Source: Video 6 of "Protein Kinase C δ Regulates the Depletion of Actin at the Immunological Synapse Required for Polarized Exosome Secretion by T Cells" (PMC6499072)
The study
The authors lower, restore or mutate PKCδ in human T cells, mainly the Jurkat line, and test its role in the traffic of multivesicular bodies, exosome secretion and actin organisation when T cells meet antigen-presenting cells. PKCδ is activated by the lipid diacylglycerol (DAG).

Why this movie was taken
It is part of the description of where PKCδ is in the living cell during synapse formation, with PKD1, another DAG-activated kinase, imaged in parallel for comparison. A Jurkat T cell co-expressing GFP-PKCδ and DsRed2-PKD1 is challenged with Raji B cells pulsed with the superantigen SEE (1 µg/ml). Left panel: GFP-PKCδ (green) merged with CMAC (blue), the dye labelling the Raji cells. Right panel: DsRed2-PKD1 (red) merged with CMAC, same field. Time-lapse fluorescence; the printed clock runs from 0 to 56 min over 64 frames. What event 0 min marks is not stated; no scale bar is given.

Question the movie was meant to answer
Where in the T cell is each of the two kinases, and does either distribution change over time with respect to the contact with a Raji cell?

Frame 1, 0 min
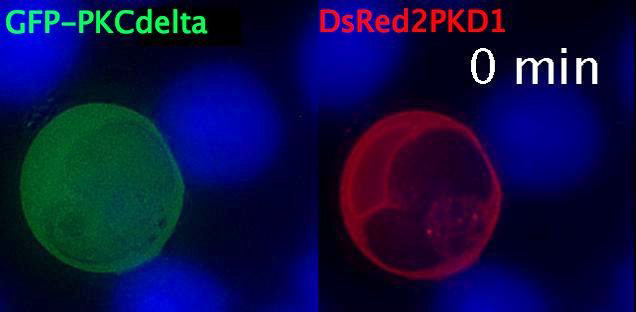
The Jurkat T cell has several SEE-pulsed Raji B cells around it. SEE bridges MHC class II on the Raji cell to the T-cell receptor. In T cells generally, the triggered receptor activates phospholipase Cγ1, which makes DAG in the plasma membrane at the contact, while the centrosome, Golgi and multivesicular bodies move toward it. Both kinases bind DAG through C1 domains, and novel PKCs can phosphorylate and activate PKD1. Filming them together tests whether each gathers at the synapse or on internal membranes, and for how long.

At 0 min the T cell already lies against one Raji cell, with its facing edge slightly flattened, and a second is close beneath it. GFP-PKCδ is mostly diffuse through cytosol and nuclear area, with only a faint rim that includes the Raji-facing edge, so there is no clear synaptic accumulation. PKD1 is cytosolic and largely kept out of two big rounded areas, probably nuclear lobes. It looks brighter along the cortex and nuclear border than in the thickest cytosol, but that band is about a tenth of the cell wide, too broad for a membrane, and the flat centre is where GFP-PKCδ is brightest, so clipped signal is more likely than cortical binding. PKD1 does not favour the contact. Its small puncta cluster beside the nuclear areas, on the side near both Raji cells; they may be Golgi or endosomal membranes, though DsRed2 can aggregate. PKCδ shows small dark holes nearby, probably vesicles. Receptor signalling may already have begun, since time zero is undefined.

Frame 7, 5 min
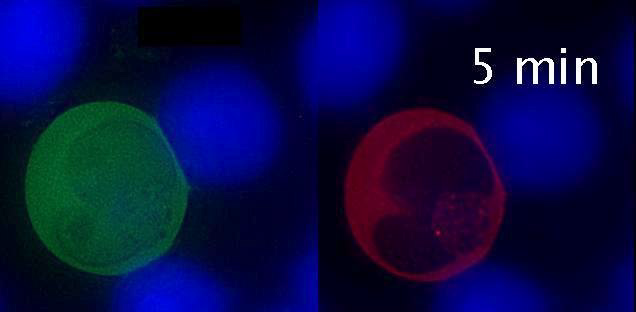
The T cell keeps PKD1 in its cytosol through the first minutes, and no convincing move between compartments can be seen. The bright PKD1 bands along the cortex and nuclear borders fade by about 4 min, but the nuclear areas and the hazy organelle region dim over the same minutes, and total PKD1 signal falls by about a quarter. Only the flat patch in the thickest cytosol keeps its level while shrinking. PKD1 leaving membranes would brighten the cytosol and conserve the total, so early fading of DsRed2 under a clipped display explains this better, although a small membrane release cannot be excluded. GFP-PKCδ and the CMAC signal stay steady, so the change belongs to the PKD1 channel alone.

A thin PKD1 line persists along the Raji-facing edge, but cytosol squeezed between nucleus and membrane could produce it, so it is not proof of synaptic retention. GFP-PKCδ stays mostly diffuse, with no gathering at either contact.

PKD1 puncta remain beside the nuclear areas near the Raji cells. The T cell keeps both contacts and briefly puts out a small protrusion beside the lower one at 3–4 min, probably driven by actin.

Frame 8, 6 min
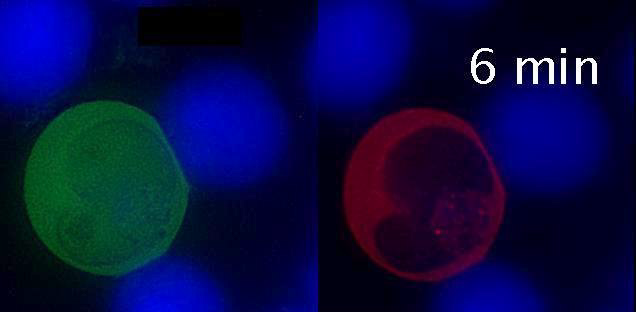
The T cell holds both contacts and its outline hardly changes in this minute. The edge against the upper Raji cell stays gently bowed and still meets the free surface at a pointed corner, while a tiny spike at that corner shrinks. Such small spikes probably reflect local actin assembly as the cell probes its partners. No further flattening against the Raji cell can be made out, so this is a steady contact, not a spreading one.

Neither kinase changes compartment. GFP-PKCδ stays diffuse through cytosol and nuclear area, and the thin line along the Raji-facing edge is no stronger than before. PKD1 remains in the cytosol at a steady level, and its puncta still sit beside the nuclear areas near the Raji cells. The early fading of PKD1 has therefore levelled off, and the contact persists without a visible build-up of either kinase, though a small bound pool could be hidden by the cytosolic signal.

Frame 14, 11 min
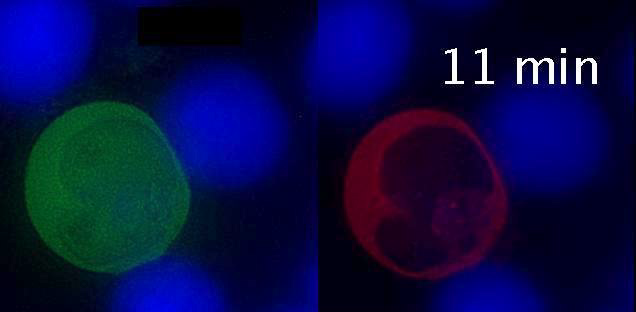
The T cell keeps both Raji contacts, and PKD1 stays in the cytosol for another 5 min. Its level is nearly steady and the Raji-facing line is no stronger, so neither contact is holding a visible share of PKD1. Whether DAG is low there or simply not capturing PKD1 cannot be told, because DAG is not measured here.

The change is internal. The brightest PKD1 punctum fades by about 9 min and others near the Raji-facing edge weaken, leaving a few faint ones in a hazy patch beside the nuclear areas. The nuclear outlines shift slightly and PKCδ's dark holes become harder to see over the same minutes, so organelles have probably moved through the focal plane. Bleaching or dispersal of the puncta is also possible, and I see no directed transport to a contact.

GFP-PKCδ remains diffuse. By 11 min the pointed corner beside the upper contact has rounded, so that angular shape was temporary and not clear evidence of progressive spreading.

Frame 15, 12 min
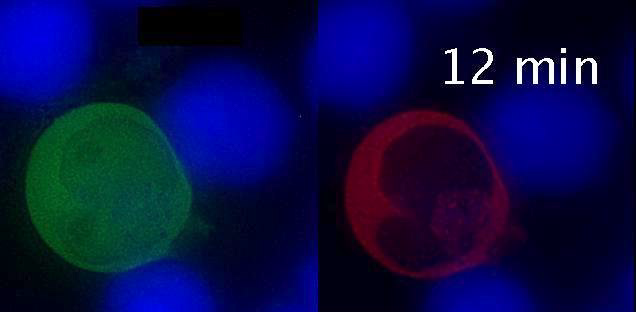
The T cell pushes out a small, faint protrusion from the free edge between its two Raji contacts, pointing into the gap beside the lower Raji cell. Both GFP-PKCδ and PKD1 appear in it weakly, as expected if cytosol flows into a thin ruffle or lamellipodium, so it is not evidence that either kinase is recruited there. Actin polymerisation probably drives it, as in other T cells probing a partner. Like the brief protrusion at 4 min, it may not last.

Inside the cell, PKCδ's small dark holes near the same side become easier to see again, probably as vesicles drift back through the focal plane. The hazy PKD1 patch next to the nuclear areas looks slightly grainier, but no bright puncta come back, so bleaching or dispersal remains possible for those that faded by 11 min.

Otherwise both kinases keep their distributions: PKCδ stays diffuse, PKD1 stays cytosolic, and neither builds up at a Raji contact.

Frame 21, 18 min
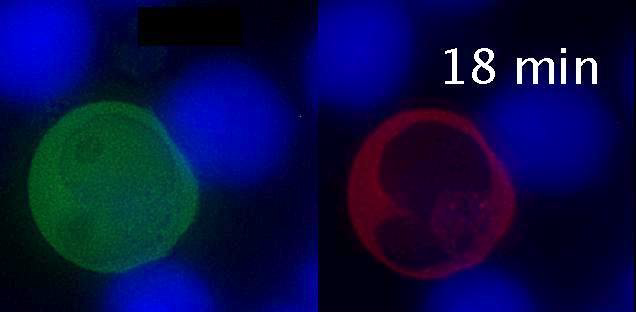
The T cell moves cytoplasm into the side between its two Raji contacts and fits more closely against the upper Raji cell. Mostly by 14 min, that side bulges outward, the cytosolic PKD1 layer between nucleus and membrane thickens, and the edge facing the upper Raji cell becomes straight to slightly concave. The edge loses nearly half of its earlier outward bow and stays that way to 18 min, which supports adhesion and actin remodelling at the contact, though actin is not labelled. The 12 min protrusion is gone within about a minute; another small one appears at 15 min and withdraws, consistent with transient probing.

Both kinases fill the thickened layer without brightening along the contact membrane, so this is probably cytosol redistributing, not recruitment. PKD1 puncta flicker but stay beside the nuclear areas, with no progressive movement to either Raji cell. PKCδ remains diffuse; the round area within the upper nuclear lobe that it partly avoids is clearer now, probably a nucleolus coming into focus.

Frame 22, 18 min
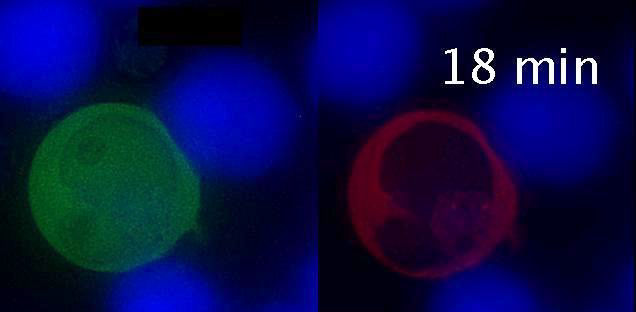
The T cell extends another short protrusion from its free edge into the gap beside the lower Raji cell, within a minute and close to where earlier ones arose. Repeated outgrowth here suggests a locally active cortex, with actin polymerisation probably pushing the membrane out near its partner, though actin is unlabelled and a bleb is also possible. GFP-PKCδ and PKD1 both enter it only faintly, as expected for cytosol filling a thin extension, so neither kinase appears to be recruited.

The T cell's edge facing the upper Raji cell stays straight. The Raji cell itself now lies slightly farther from the gap, but the CMAC image refreshes only about every 6 min, so that shift may have built up gradually. The contact shape therefore survives small partner movements, which fits adhesion without proving it. PKCδ stays diffuse through cytosol and nuclear area, and PKD1 stays cytosolic, with the same few puncta beside the nuclear areas. Neither kinase brightens along either Raji contact.

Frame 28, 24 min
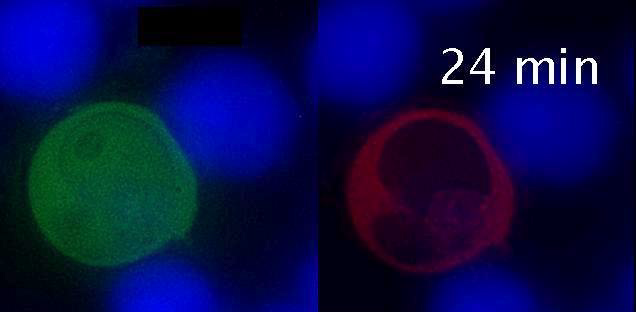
The T cell holds both Raji contacts for another 6 min, and its cortex in the gap between them cycles again. The 18 min protrusion shortens over the next few minutes and is gone by about 22 min, then a broader one forms at nearly the same place by 24 min. Outgrowth and withdrawal at one site fit a locally active patch of actin cortex, probably probing near the partner, more than steady spreading. Both kinases only faintly fill the new extension. A small cusp also points toward the lower Raji cell at 19 min and then disappears.

At the upper contact, the slight concavity seen at 19 min eases to a straighter edge. The close fit therefore fluctuates while the contact itself persists.

PKCδ remains diffuse in cytosol and nuclear area, and PKD1 remains cytosolic, with no build-up of either at a Raji-facing membrane. PKD1 puncta fade after 21 min and partly return by 24 min, still beside the nuclear areas, so movement out of focus is likely. Since the movie began, neither contact has gathered a visible share of either kinase.

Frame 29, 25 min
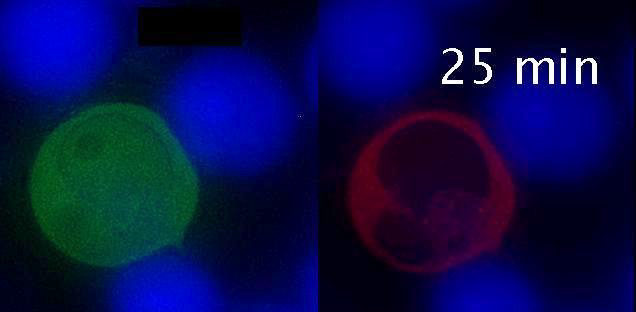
The T cell begins to withdraw its newest protrusion within a minute, leaving a pointed corner with a short, thin remnant that now bends toward the lower Raji cell. The edge running from that corner along the lower Raji cell is also straighter. This is another turn of the outgrowth and withdrawal already seen at this site, probably driven by local actin assembly and contraction. The fit at the upper contact does not change measurably.

Neither kinase follows these changes. GFP-PKCδ stays diffuse, and PKD1 fills the cytosol up to the corner without brightening along either Raji contact. The few faint PKD1 puncta in the hazy patch and the probable nucleolus in the PKCδ signal look much as they did a minute earlier, so the organelles near the synapse-facing side are not visibly rearranged while the cortex moves.

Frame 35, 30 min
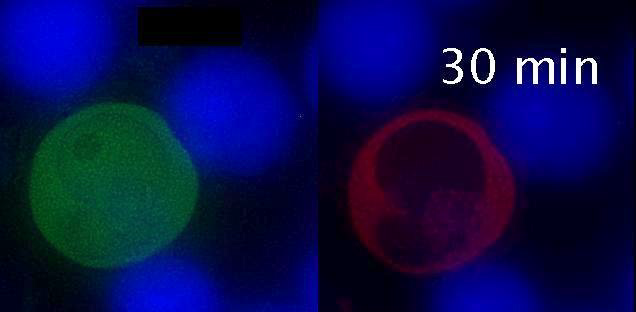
The T cell pauses its probing in the gap between the two Raji cells. The pointed corner left by the last protrusion is smoothed away by 26 min, and no new extension forms there up to 30 min. The cortex probably rounded the edge as local actin assembly fell and contraction or membrane tension took over, though actin is unlabelled. Both contacts persist without this activity. The edge against the upper Raji cell stays nearly straight, within its earlier fluctuation.

The upper nuclear area becomes rounder and draws away from the upper contact, so the cytosolic PKD1 layer behind that contact thickens to about an eighth of the cell's width, from about a twentieth at the start. Nuclear movement, probably with cytoplasm and organelles gathering on the synaptic side, would do this without PKD1 recruitment, though a focus change may contribute. The PKD1 puncta soften into the hazy patch while the probable nucleolus stays equally clear, so organelle movement or bleaching explains their fading better than a focus shift alone. GFP-PKCδ stays diffuse, and neither kinase brightens along a Raji-facing membrane.

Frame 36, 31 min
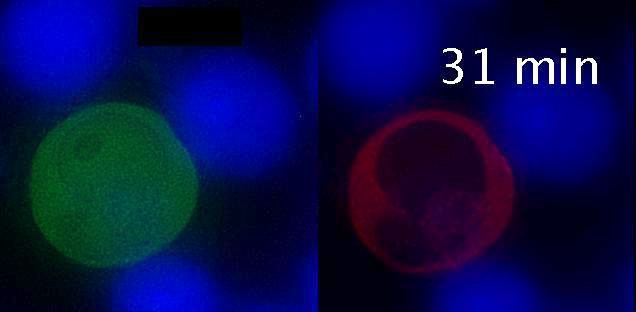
The T cell may be starting to hold PKD1 at its upper Raji contact. A faint, thin PKD1 line appears at the gap-side end of the contact, where none stood out over the previous five minutes. It is only about a quarter brighter than the cytosol and is seen at one time point that coincides with overlapping CMAC signal, so it is a candidate, not yet recruitment. If it is real, local DAG could be capturing PKD1, but DAG is not measured.

Otherwise the cell stays in its quiet phase, with no new protrusion in the gap between the two Raji cells and both contacts kept. Adhesion does not visibly depend on that probing. The edge facing the upper Raji cell remains nearly straight.

GFP-PKCδ stays diffuse through cytosol and nuclear area, still partly avoiding the probable nucleolus, and has no matching line. Most PKD1 stays cytosolic around the nuclear areas, with its hazy patch in place.

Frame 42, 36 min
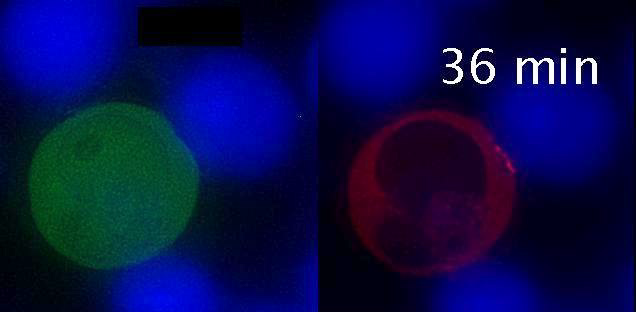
The T cell now gathers PKD1 at its contact with the upper Raji cell, the first convincing build-up at a synaptic membrane in this movie. The thin line hinted at 31 min is clear along the gap-side part of the contact by 32 min, brightens over the next 3 min, then breaks into a row of bright puncta about twice as bright as the cytosol by 36 min.

Local DAG production could capture PKD1 through its C1 domains, though neither DAG nor kinase activity is measured. The puncta could be signalling clusters, small membrane folds or vesicles near the membrane; DsRed2 aggregation is also possible.

GFP-PKCδ shows at most a faint line there around 34–35 min, no brighter than the cytosol behind it when averaged along the contact. This argues against extra cytosol or membrane folding alone explaining the PKD1 signal. At the far edge of the lower contact a slender PKD1-containing process appears by 35 min, with a faint spot at its base, but PKD1 does not build up there comparably. Most of it stays cytosolic, so recruitment is local and partial.

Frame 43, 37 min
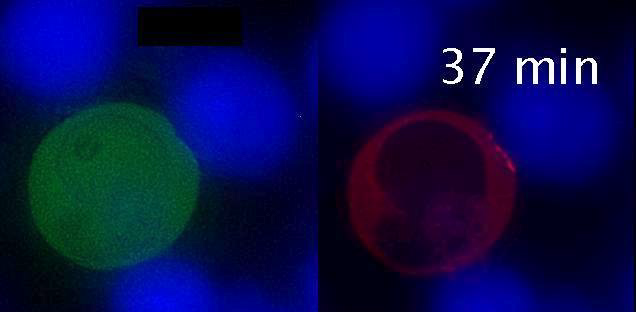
The T cell keeps PKD1 at the upper Raji contact for another minute, and the enriched zone reaches slightly farther along the contact, away from the gap, where a weak new patch appears. The puncta now sit closer together along the membrane and are still brightest at the gap-side end. The build-up has therefore lasted about five minutes since 32 min while its fine pattern changes, which fits continued local capture, probably by DAG, with clusters or small membrane folds rearranging. One weak patch does not prove spreading.

GFP-PKCδ shows at most a faint thin line along the same edge and remains diffuse through cytosol and nuclear area, so any bound share is much smaller than PKD1's. The probable nucleolus and the hazy PKD1 patch beside the nuclear areas look essentially unchanged, so there is no sign of a focus shift that would account for the new pattern at the contact. Most PKD1 remains cytosolic, with no comparable build-up at the lower Raji contact.

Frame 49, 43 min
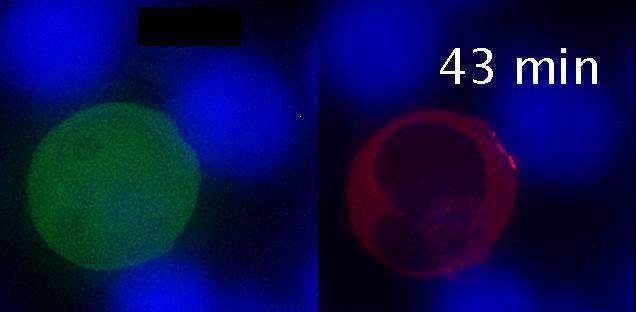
The T cell holds PKD1 at its upper Raji contact for another 6 min, so this build-up has now lasted about 11 min. The separate puncta merge into a brighter, more continuous streak at the gap-side end by about 40 min, and the weaker patch at the far end persists. At its brightest point the streak now stands about 2.6 times above the cytosol. Capture therefore seems stable but uneven, probably following local DAG, although a membrane fold or adhering vesicles could sharpen the streak.

The contact edge dips inward again by 43 min, clearest in the GFP-PKCδ outline, as the T cell probably moulds itself around its partner. PKCδ stays diffuse, with no matching streak, so folding alone is an unlikely cause. At the far edge of the lower contact, a faint PKD1 spot at the base of the slender process stays in the same place from about 41 min. It is barely brighter than the cytosol, so it is at most a very small second pool, or simply cytosol in the process.

PKD1 puncta beside the nuclear areas become slightly grainier while the probable nucleolus stays equally clear, so organelle movement probably contributes, not focus alone.

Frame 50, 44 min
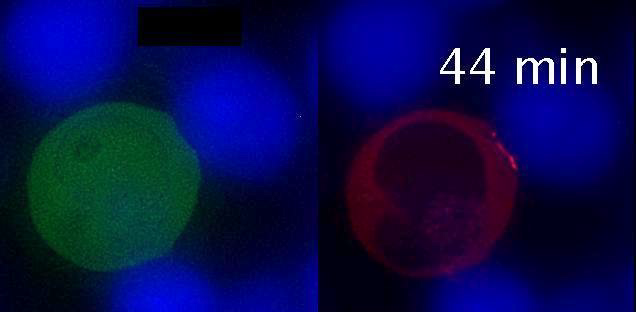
The T cell keeps PKD1 at its upper Raji contact, now about 12 min after the build-up began, and only its fine pattern changes. The streak near the gap-side end looks slightly more broken into small bright spots, while the weaker patch farther along the contact remains. Local DAG probably still holds this pool while clusters or membrane folds rearrange, but one minute of such change is close to frame-to-frame flicker.

The small PKD1 spot at the far edge of the lower Raji contact also stays in place, but with only about a tenth of the upper streak's contrast over its surroundings. Strong capture thus remains confined to one of the two contacts, perhaps because receptor signalling is stronger there, and most PKD1 stays cytosolic.

GFP-PKCδ remains diffuse through cytosol and nuclear area, still without a matching streak. The inward dip of the contact edge persists, and no new protrusion appears in the gap between the Raji cells.

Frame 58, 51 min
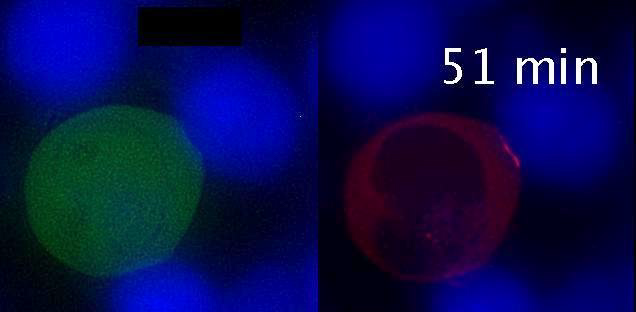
The T cell still holds PKD1 at its upper Raji contact, about 19 min after the build-up began. The separate spots join into a smooth line by 47–48 min, its brightest point so far at nearly three times the cytosol, while the weaker patch at the far end fades. By 51 min the line keeps its length, about a sixth of the cell's width, but has dimmed. Local DAG may be falling, or clusters or a membrane fold may be rearranging. The probable nucleolus also blurs by 51 min, so a focus shift could account for some of the dimming.

The cytosolic layer behind this contact thickens to about a fifth of the cell's width as the nuclear edge draws back, yet GFP-PKCδ stays diffuse without a matching line, so extra cytosol does not explain the PKD1 signal. A bright PKD1 punctum appears in the notch between the nuclear lobes around 48–50 min and is gone by 51 min, when another stands out beside the hazy patch. These are probably vesicles crossing the focal plane, with no visible route to the synapse. The small PKD1 spot at the lower contact stays at one place without growing.

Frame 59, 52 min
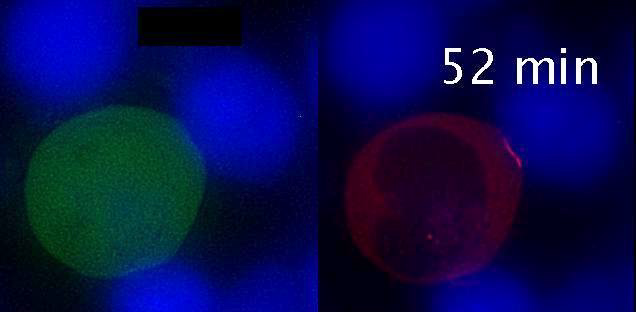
The T cell keeps PKD1 at its upper Raji contact, now about 20 min after the build-up began, and the dimming seen by 51 min does not continue. The line brightens slightly over an unchanged length and looks more even, still peaking near the gap-side end. PKD1 is probably still held by local DAG. One minute of change is close to the earlier flicker, and a small focus shift may have made the pool look dimmer at 51 min.

The edge facing this Raji cell straightens slightly as its inward dip eases, within its earlier fluctuation. GFP-PKCδ follows that outline but stays diffuse, with no matching line. Beside the hazy patch, one PKD1 punctum persists and brightens, and the probable nucleolus remains blurred, so focus or organelle movement could explain this. The small spot at the far edge of the lower contact persists but does not grow, so strong capture remains confined to one partner.

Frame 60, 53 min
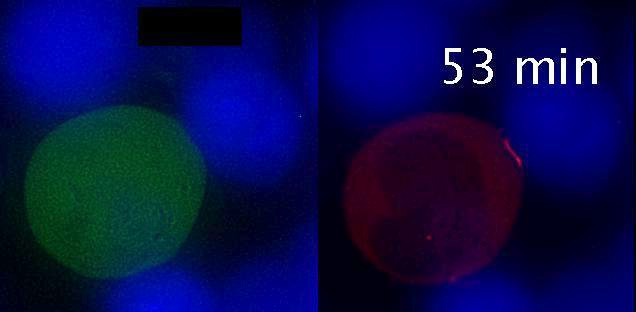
The T cell keeps PKD1 at its upper Raji contact, now about 21 min after the build-up began. The thin line there becomes brighter and more even along its length, nearly back to its peak relative to the cytosol. This recovery weakens the idea that PKD1 was being released by 51 min. PKD1 is probably still held by local DAG, but the small dark holes in GFP-PKCδ, probably vesicles, reappear while the PKD1 nuclear border and the probable nucleolus fade, so a focus shift may have sharpened the line.

The Raji cell's blurred body now lies slightly farther away, a shift that may have built up over several minutes because the CMAC image is refreshed only occasionally. The T cell's facing edge and its PKD1 stay in place, as expected if adhesion persists. GFP-PKCδ remains diffuse with no matching line. One PKD1 punctum persists beside the nuclear areas, and the small spot at the far edge of the lower contact is still there, far weaker than the upper line.

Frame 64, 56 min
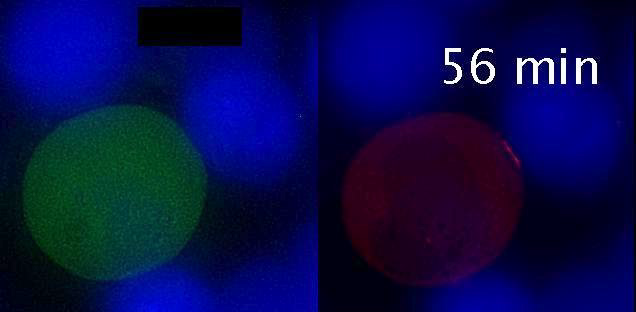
The T cell still holds PKD1 at its upper Raji contact when the movie ends, about 24 min after the build-up began, but the line dims from about 54 min and looks finer and slightly beaded by 56 min. It remains about twice as bright as the cytosol. Local DAG or the bound pool may be falling. However, the PKD1 nuclear border almost disappears, the bright punctum beside the nuclear areas weakens, and the cell outline widens slightly over the same minutes. A focus shift or bleaching could therefore explain the dimming, so I would not call it release.

GFP-PKCδ remains diffuse with no matching line, and the lower contact gains no clear PKD1 beyond the small spot at its far edge, which has faded by 56 min.

Over the whole movie, PKD1 is cytosolic for about 31 min, then part of it gathers late and persistently at one contact, probably through DAG. Its dimming in the first minutes affects the whole cell and is not good evidence of leaving the cortex. PKCδ shows no synaptic build-up, although a small membrane-bound pool could be hidden by its cytosolic signal. In other T cells, three of the four novel PKCs (θ, ε and η) are reported to gather at the synapse, with PKCδ the exception (PMC3994095). The two kinases therefore respond differently in this cell, despite both binding DAG.

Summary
SEE links Raji MHC class II to the T-cell receptor. In T cells generally, this triggers DAG production, and C1 domains help bring kinases to DAG-rich membranes. At 0 min the T cell already touches two Raji cells, with PKD1 in its cytosol, kept out of the nuclear areas, and GFP-PKCδ spread through cytosol and nuclear area. PKD1 dims in the first 4 min across the whole cell, with a clipped-looking patch in the thickest cytosol, so this is probably fading of the label and not release from membranes. Until about 25 min the T cell reshapes its upper contact and repeatedly extends and withdraws small protrusions between the two partners, probably through actin, while its nucleus draws back from the upper contact. From 31–32 min it gathers a small share of PKD1 along the upper contact, as puncta by 36 min and a more continuous streak by about 40 min, peaking near three times the cytosol at 47 min. The line is still about twice the cytosol at 56 min, when focus or bleaching may contribute to its dimming. The likely cause is local DAG, which is not measured. GFP-PKCδ stays diffuse, and both contacts persist.

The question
The movie answers this for one cell. PKD1 changes its distribution: it is cytosolic at 0, 18 and 30 min and partly concentrated at the upper Raji contact at 36, 44 and 56 min. The lower contact gains only a small spot at its far edge, clearest from about 41 to 55 min. GFP-PKCδ remains in cytosol and nuclear area throughout; averaged along the upper contact it is no brighter than the cytosol behind it while PKD1 builds up, apart from a possible faint line around 34–37 min. It therefore shows no synaptic accumulation. The answer is limited to apparently one focal plane. Time zero is undefined, a small bound PKCδ pool could be hidden, and PKCδ on multivesicular bodies cannot be judged without a marker.

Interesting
First, two DAG-binding kinases behave differently at the same contact. PKD1 gathers and PKCδ does not. In other T cells, novel PKCs θ, ε and η are reported to gather at the synapse, with PKCδ the exception, and for PKCθ and its relatives the linker before the kinase domain helps set where they go after C1 domains bring them in (PMC3994095). I am confident of the difference, but not of the cause. A DAG sensor, a membrane marker, a C1-mutant PKD1 and PKCδ with a swapped linker could test it.

Second, the T cell gathers PKD1 strongly at only one of two contacts. Unequal receptor signalling could explain this, though the lower synapse may lie outside the focal plane. I am moderately sure of the asymmetry. Three-dimensional imaging with calcium and DAG reporters, and one unpulsed partner, would help.

Third, the cytosolic layer behind the upper contact grows from about 4% of the cell's width at 0 min to 13% at 30 min and 21% at 51 min, so the nucleus had begun to retreat before PKD1 gathered. Protrusions in the gap also stop around 26 min, although a slender process appears at the lower contact by 35 min. The T cell may be polarising its cytoplasm toward a maturing synapse, but cell rotation, a focus change or coincidence are possible, so confidence is low. Imaging a centrosome marker and LifeAct with PKD1 in many cells would test it.

